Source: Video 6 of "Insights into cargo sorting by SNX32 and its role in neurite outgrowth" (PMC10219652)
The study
The authors examine SNX32, a PX- and BAR-domain protein of the endosomal sorting machinery, in HeLa, neuronal and glial cell lines, asking which proteins it binds, what it does in membrane trafficking and whether it matters for neuronal differentiation.

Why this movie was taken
It is part of a neurite outgrowth assay comparing knockdown of SNX32 with knockdown of Basigin (BSG), a transmembrane immunoglobulin-superfamily protein. Neuro2a mouse neuroblastoma cells were transfected with shRNA plasmids; 6 h later the medium was changed to 1% serum with 10 µmol/l retinoic acid to induce neurites. Five panels, left to right, labelled: shc002 (non-targeting control), shSNX32#4, shSNX32#6 (two SNX32 shRNAs), shBSG#7, shBSG#8 (two BSG shRNAs). Transmitted light, no fluorescent marker (the paper says both DIC and phase contrast); ×4 objective, in an incubator. Background brightness differs between panels. Stated interval 1 min, for up to 48 h; the printed clock runs from 00:00 to 47:55, apparently hours:minutes. Scale bar 100 µm, in the last panel.

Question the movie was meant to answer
How do cell shape, neurite sprouting, neurite length and contacts between cells change over time after induction, and do the five conditions differ?

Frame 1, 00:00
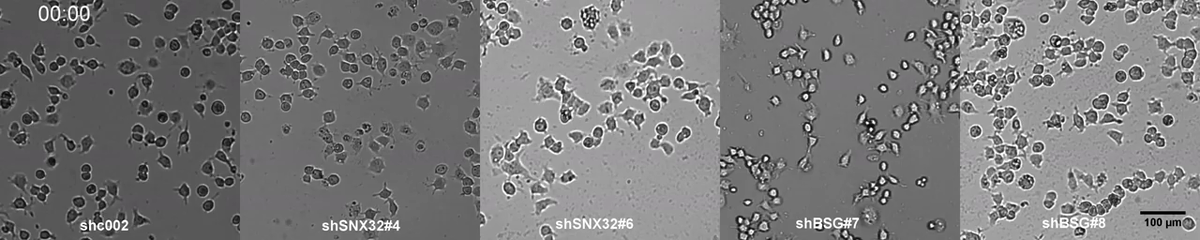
These Neuro2a neuroblastoma cells are still dividing-type precursors at the start of a push toward a neuronal shape. Retinoic acid acts through nuclear receptors to change transcription, while low serum weakens the drive to proliferate. In responding cells, microtubules extend behind an actin-rich growth cone, and vesicle traffic must supply membrane and adhesion proteins to the growing tip. SNX32 pairs with other sorting nexins that carry membrane-curving BAR domains. Its PX domain lacks the usual pocket for PtdIns3P (PMC5348129) and can instead bind a cargo tail, that of the mannose 6-phosphate receptor (PMC7082075), so SNX32 probably helps pick cargo out of endosomes. Basigin, a surface protein that helps bring monocarboxylate transporters to the plasma membrane (PMC2409183), could be such a cargo, so similar defects after losing either would suggest a shared pathway without proving it.

Little differentiation has happened yet. Most control somata are round or polygonal, and several carry one to three stubby processes, mostly shorter than a soma or about its length, so outgrowth must be judged against this baseline. Paired round cells may be recent divisions or simply neighbours in contact. The knockdown panels hold similar mixtures, though clustering and density already vary. The shBSG#7 cells look smaller and brighter, which may reflect rounding or just different optics. If the clock starts near induction, only hours after transfection, existing SNX32 and BSG protein probably persists, and no marker shows which cells took up plasmid.

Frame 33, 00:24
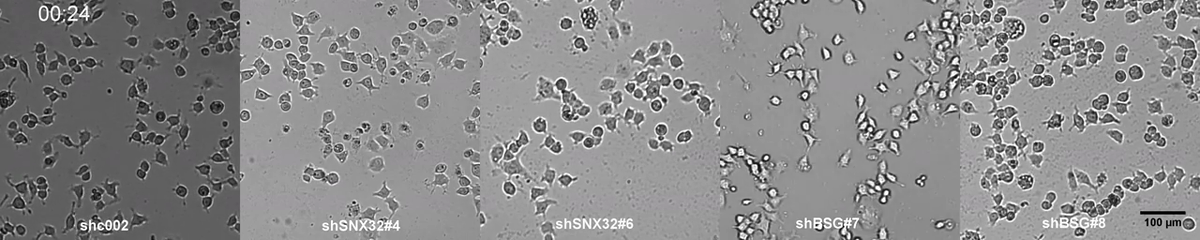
The cells are remodelling their edges rather than building new neurites, as expected if 24 minutes is too short for retinoic acid to act through transcription and new protein synthesis.

Among the shSNX32#4 cells, a many-cornered isolated cell smooths into a rounder triangle, and a flat, ragged cell draws its margin into a more even outline. Meanwhile, a star-shaped cell and a neighbour with several branched processes keep most of their extensions at similar length. Retracting corners probably reflect local actin turnover and adhesion release, whereas the persistent processes may already be stabilised by microtubules, although neither is labelled. Some shBSG#7 cells look more angular and spread, possibly still settling onto the substrate.

Control cells shift and change their short processes without a clear net gain in length, yet they already rearrange more than the cells of any knockdown field. So few hours after transfection, little SNX32 or BSG can have been lost, so this difference more likely comes from the culture or field than from the hairpins. The brightening of the shSNX32#4 and shBSG#7 backgrounds is an illumination change, not cell thinning.

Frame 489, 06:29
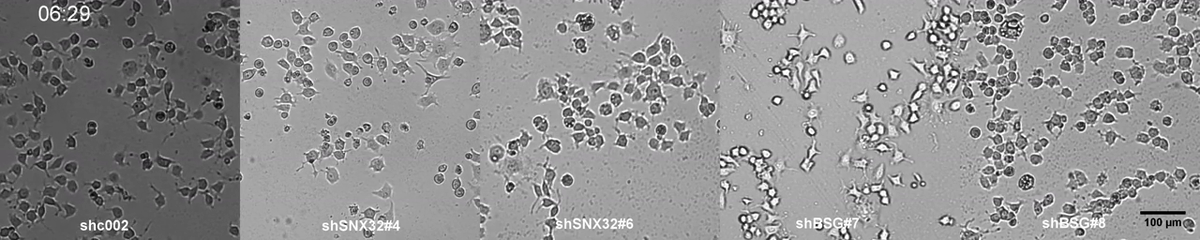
The cells are still proliferating while they explore and polarise, so retinoic acid and low serum have not yet taken them out of cycle. At least five control cells round up and split between about 03:00 and 06:29. In two of them a dark central bar, probably the metaphase plate, is visible shortly before the split, and their daughters have flattened and sprouted short processes by 04:28. In shBSG#7, a cell in the central cluster rounds up at about 03:50, is two bodies by 04:48 and respreads by 05:31, so division takes about an hour there too.

Processes turn over meanwhile, probably through ordinary actin remodelling and crawling. One shBSG#7 cell stretches by about 03:26, then keeps a curved process on one side and a thin tail on the other. Some processes are already long: a thin, tip-swollen one in the control, and three on a star-shaped shSNX32#4 cell, each up to about two soma lengths.

Control somata move about 6 µm in half an hour, against 1.5–3 µm in every knockdown field. The gap has been there since the first hours, when little protein can have been lost, so it cannot be assigned to the knockdowns.

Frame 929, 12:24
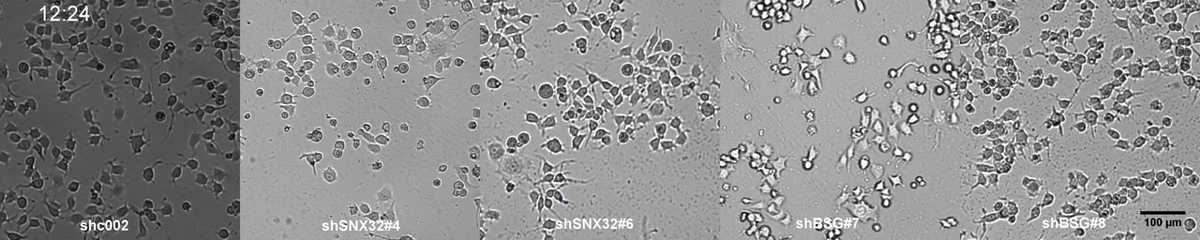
The control cells now sort their processes into lasting and short-lived ones, as expected when microtubules stabilise some extensions while actin-driven probing continues. One spindle-shaped cell holds a thin process about three soma lengths long, near 100 µm, with a swollen, growth-cone-like tip. Much of it was already there at 06:29, where it ran past a neighbour that has since moved away.

Nearby, a compact cell keeps a new tip-swollen process from about 09:26. A many-pointed cell pushes out two long processes by 11:21 but has largely withdrawn them an hour later, showing that early length is reversible. Another thin process links two separated somata by 11:21 and persists, though its origin is unclear and contact does not prove a synapse.

The shSNX32#4 cells are also losing ground. The star-shaped cell retracts two of its three long processes by 12:24, and a well-spread neighbour shrinks between 10:28 and 12:24 into a small, dark, lobed body, probably by apoptosis, although another cell there divides at about 10:28. In shSNX32#6, a lower cluster already sends processes of 50–75 µm into open space. Outgrowth is therefore not blocked outright, and the hairpin pairs remain inconsistent.

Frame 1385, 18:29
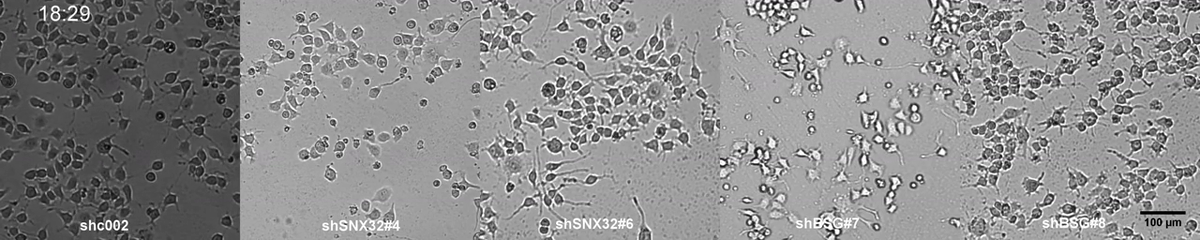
The cells are now differentiating while some still divide. One control cell with a single tip-swollen process rounds up by 14:24, its shaft thins away by 14:43, and it splits into two bodies by 15:26. This is probably mitosis, in which the cell dismantles its interphase microtubules and loosens its adhesions, so a neurite need not mean cell-cycle exit. The old tip stays on the substrate as a dot, and one daughter sends a short process to it by 16:28, perhaps along a leftover adhesion, but by 18:29 that process has gone. A nearby dark, granular cell has stayed round since the movie began, far too long for mitosis, and is probably dying or arrested.

The shSNX32#4 cells are dying as well as staying compact. One rounds up by 13:31, blebs at 14:28 and is a small dark ball from 16:28, as in apoptosis, and the star-shaped cell collapses into granular fragments. Yet another cell there grows a process of about 100 µm by 17:31, already shorter at 18:29, so outgrowth is possible in this culture.

The clearest net outgrowth is in shSNX32#6, whose lower cluster fans out processes of up to about 100 µm by 16:24. Knockdown efficiency, untransfected cells and local density could all explain the contrast.

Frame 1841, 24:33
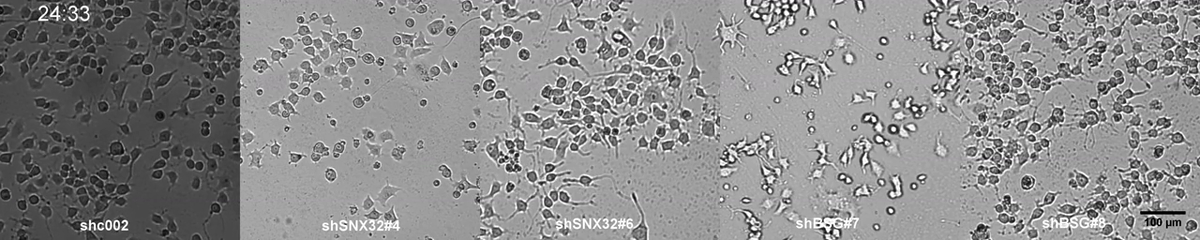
The cells are now replacing and repositioning neurites as much as lengthening them. A neurite lasts only while microtubules, adhesions and membrane supply outweigh contractile pull, so a day of retinoic acid has not locked in every process.

In shBSG#7, one long, thin process fades to a barely visible thread from about 20:29, and a spiky cell gives way to two touching round bodies that separate and elongate within an hour, probably a division followed by respreading. In the shSNX32#6 fan, two processes shorten by about half or more and a third holds its length, while a fourth grows from about 50 to 100 µm and reaches a neighbour's neurite tip by 24:33. The long shSNX32#4 process withdraws as its soma rounds up by 20:00. Some shBSG#8 cells carry several thin processes of about 50 µm.

Two outsized shSNX32#6 cells round up and then part ways. One cleaves into lobes at 20:29 and is two spread cells by 20:57. The other breaks up from about 20:57 into roughly eight dark bodies that do not respread, probably apoptotic fragmentation, perhaps after a failed mitosis. Two shBSG#8 cells also shrink into granular balls. Growth, division and death run side by side, with no consistent hairpin effect on neurites.

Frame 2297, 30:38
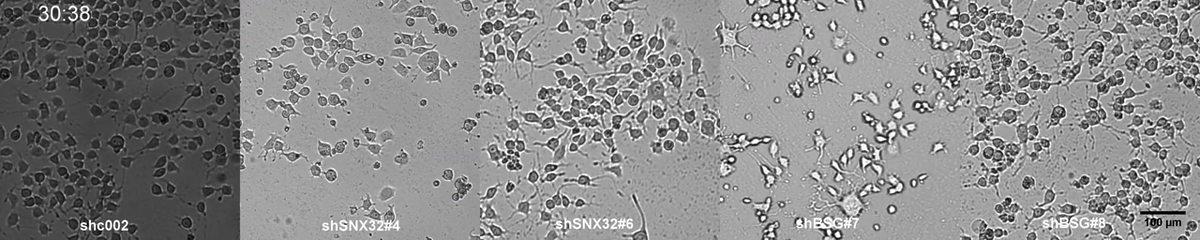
The control culture is still both renewing and losing cells while it differentiates. One control cell fringed with short processes rounds up by 26:33, is two adjacent cells by 27:36 and is still a spread pair an hour later. At least four other control cells split between 25:31 and 28:38, including one that had carried a thin process, so a day and more of retinoic acid and low serum has left many cells in cycle. Another cell stays round from about 25:02 to 28:00, then becomes a dark, lobed body that does not respread. Apoptosis is the likeliest reading, perhaps after a stalled division, although no death marker is present.

Amid this turnover, a thin process about three soma lengths long joins two control somata by 27:36 and still does at 30:38, so some extensions are being stabilised, probably by microtubules and adhesion.

Most living shSNX32#4 cells remain compact, and one very large, thinly spread cell there gathers into a broad sphere by 30:38. The shSNX32#6 cells keep neurites along their cluster edges, and shBSG#7 keeps flat, many-pointed cells. The hairpin pairs disagree on neurites but share slow movement: 1–2 µm in half an hour against about 6 µm in control, a gap present since the start.

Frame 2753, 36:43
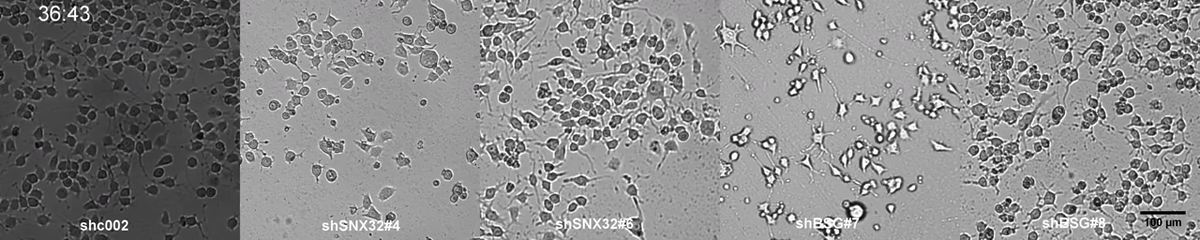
The shBSG#7 cells show that a long-lived neurite tree can collapse in about 20 minutes while neighbouring cells still extend. The very flat cell keeps its branched processes until 34:19 and is a large, bright sphere by 34:38. A few branches remain attached then, perhaps as retraction fibres, and are gone by 35:41. Loss of adhesion plus cortical contraction probably pulls the cell up. Its unusual size suggests it may be polyploid, so mitotic entry is possible, but it has neither divided nor respread by 36:43, about twice as long as ordinary cells here stay round, leaving prolonged arrest or early death as alternatives.

Nearby, one cell extends a process several soma lengths toward the star-shaped cell by 34:38. Its soma then elongates and shifts the same way as the process shortens, suggesting that traction on a leading process moves the cell body. A small cluster keeps parallel, tip-swollen processes throughout, probably microtubule-stabilised.

Most shSNX32#4 cells remain compact, while shSNX32#6 cells keep edge neurites. This single collapse cannot be attributed to BSG loss.

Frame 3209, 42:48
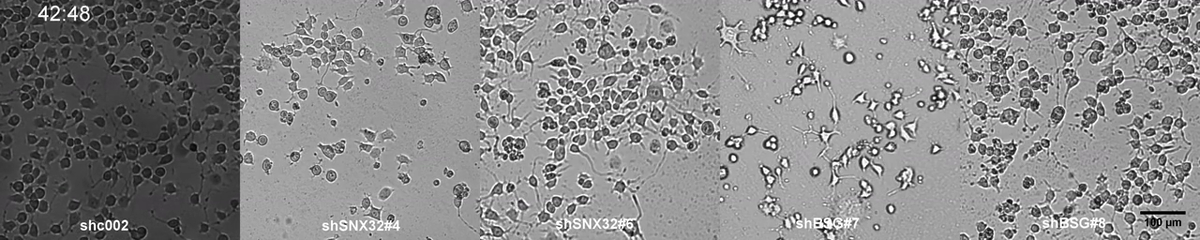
The giant rounded shBSG#7 cell tries to divide, fails and spreads again. Between 37:45 and 38:28 the sphere deforms into lobes and, at about 38:19, a dumbbell, then is a single sphere again by 39:02. It flattens by 39:45 and from 40:43 is a pale, granular, extremely thin patch edged with fine spots. This looks like cytokinesis that started and regressed, which would leave one cell with a doubled genome, although strong blebbing before respreading could look similar and no chromosomes are visible.

A giant shSNX32#4 cell meets the other fate. It is a smooth sphere at 36:43 and a shrunken cluster of dark blebs by 38:00 that does not respread, probably apoptosis. Outsized cells are therefore unstable in both cultures.

Ordinary division also continues in shBSG#7: a polygonal cell with a thin process rounds up by 39:45, is two bodies by 40:28 and respreads as an elongating pair by 41:45. Nearby, one cell keeps a process several soma lengths long as its soma reshapes, and another repeatedly touches the star-shaped cell, so selected processes stay stabilised. The hairpin pairs still disagree, so neither death nor outgrowth can be assigned to BSG loss.

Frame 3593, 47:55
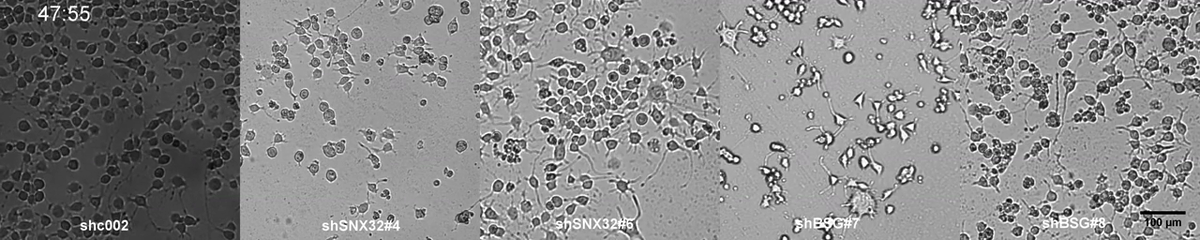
Neurite-bearing cells are still dividing at two days. An outsized control cell with a long, thin process rounds up by about 46:09, still trails that process at 47:21, and is two bodies by 47:26. Mitotic rounding therefore need not clear a neurite, and a cell this large may be polyploid, although no DNA is labelled.

The shBSG#7 cells are still trading one neurite for another. One branched cell loses its side branches by 43:36 while its main process lengthens. From about 45:30 that process shortens, and by 47:55 the soma has rounded and the lower process is gone, while a newer process reaches the neighbouring spindle cell from 47:02. Microtubules and adhesions are probably supporting one process as others lose to contractile pull. A triangular cell below keeps several processes throughout. The giant flat cell beside it stays in view the whole time and from about 46:09 pulls its edge into a sharp, spiky margin, so it is alive.

Some shBSG#8 and shSNX32#6 cells bear long neurites beside dark, fragmented clumps, whereas most shSNX32#4 cells are compact and several are small, dark remnants. With unverified knockdown, these fields show no consistent gene-specific block of neurites.

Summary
Retinoic acid, acting through nuclear receptors, and low serum push Neuro2a cells toward a neuronal shape. Actin probing starts a process; microtubules, adhesion and delivered membrane probably preserve it against contractile pull. SNX32-dependent endosomal sorting could supply surface proteins such as Basigin to that process, but no molecule is visible here.

At 00:00 most cells were round or polygonal with stubby processes; until 06:29 they mainly remodelled their edges and divided. By 12:24 some control cells held processes near 100 µm long while others withdrew theirs. The shSNX32#6 cells built a fan of neurites from about 09:26, longest near 16:24; by 24:33 some had shortened while one had doubled in length and reached a neighbour. Control divisions recur throughout (03:00–06:29, 14:24–15:26, 25:31–28:38, 47:26), and shBSG#7 also divides (04:48, about 20:29, 40:28). Probable deaths occur in every field except shBSG#7, where none was followed clearly. Control rises from about 70 to 100 detected cell bodies and shSNX32#6 from about 50 to 80, while shSNX32#4 falls slightly, from about 60 to 54.

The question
Partly. The movie shows how shape, sprouting and contacts change: edge remodelling by 06:29, selective stabilisation from 12:24, longer processes and soma-to-soma links by 24:33–36:43, and turnover to 47:55. It shows one difference shared by all four hairpins: control somata move 5–6 µm in half an hour, knockdown somata only about 1–3 µm. This was already so in the first hours, too soon for much protein loss, so field or culture differences are a serious alternative. In the paper's siRNA movie the scrambled field also rearranges fastest, but the siSNX32 field comes close to it. It does not establish a neurite block. The shSNX32#4 cells are mostly compact, yet one grows about 100 µm by 17:31, and shSNX32#6 and shBSG#8 cells carry long neurites. One field per condition, unidentified transfected cells, unknown protein levels, deaths and unequal density prevent a gene-specific conclusion; pooled neurite measurements from replicates are needed.

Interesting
1. Neurite-bearing cells divide (control, 14:24–15:26 and 47:26; shBSG#7, 39:45–41:45). One control cell left its neurite tip on the substrate and a daughter briefly reached it; its daughters stayed nearly process-free afterwards. Another still had its process when it split. Neurites may thus precede cell-cycle exit and be lost or kept through mitosis. Fairly confident. Test with a FUCCI reporter and labelled chromatin and tubulin, tracking daughters.

2. Giant cells have divergent fates. The shBSG#7 giant rounds at 34:38, deforms into a dumbbell at 38:19, returns to one sphere and respreads, as in failed cytokinesis. A shSNX32#6 giant fragments at about 21:00, a shSNX32#4 giant blebs and shrinks by 38:00, and a control giant divides at 47:26. Continuity is clear; the ploidy reading is moderate. Test with live DNA imaging, ploidy measurement and a viability dye.

3. The shSNX32#4 field begins about as populated as control but does not grow: some cells divide, while others round, bleb and condense (10:28–16:28). Death and slow movement could limit contact and indirectly limit neurites. The contrast is clear, its cause unknown. Test with matched seeding, death markers, measured SNX32 levels, motility tracking before knockdown takes hold, and rescue with hairpin-resistant SNX32.

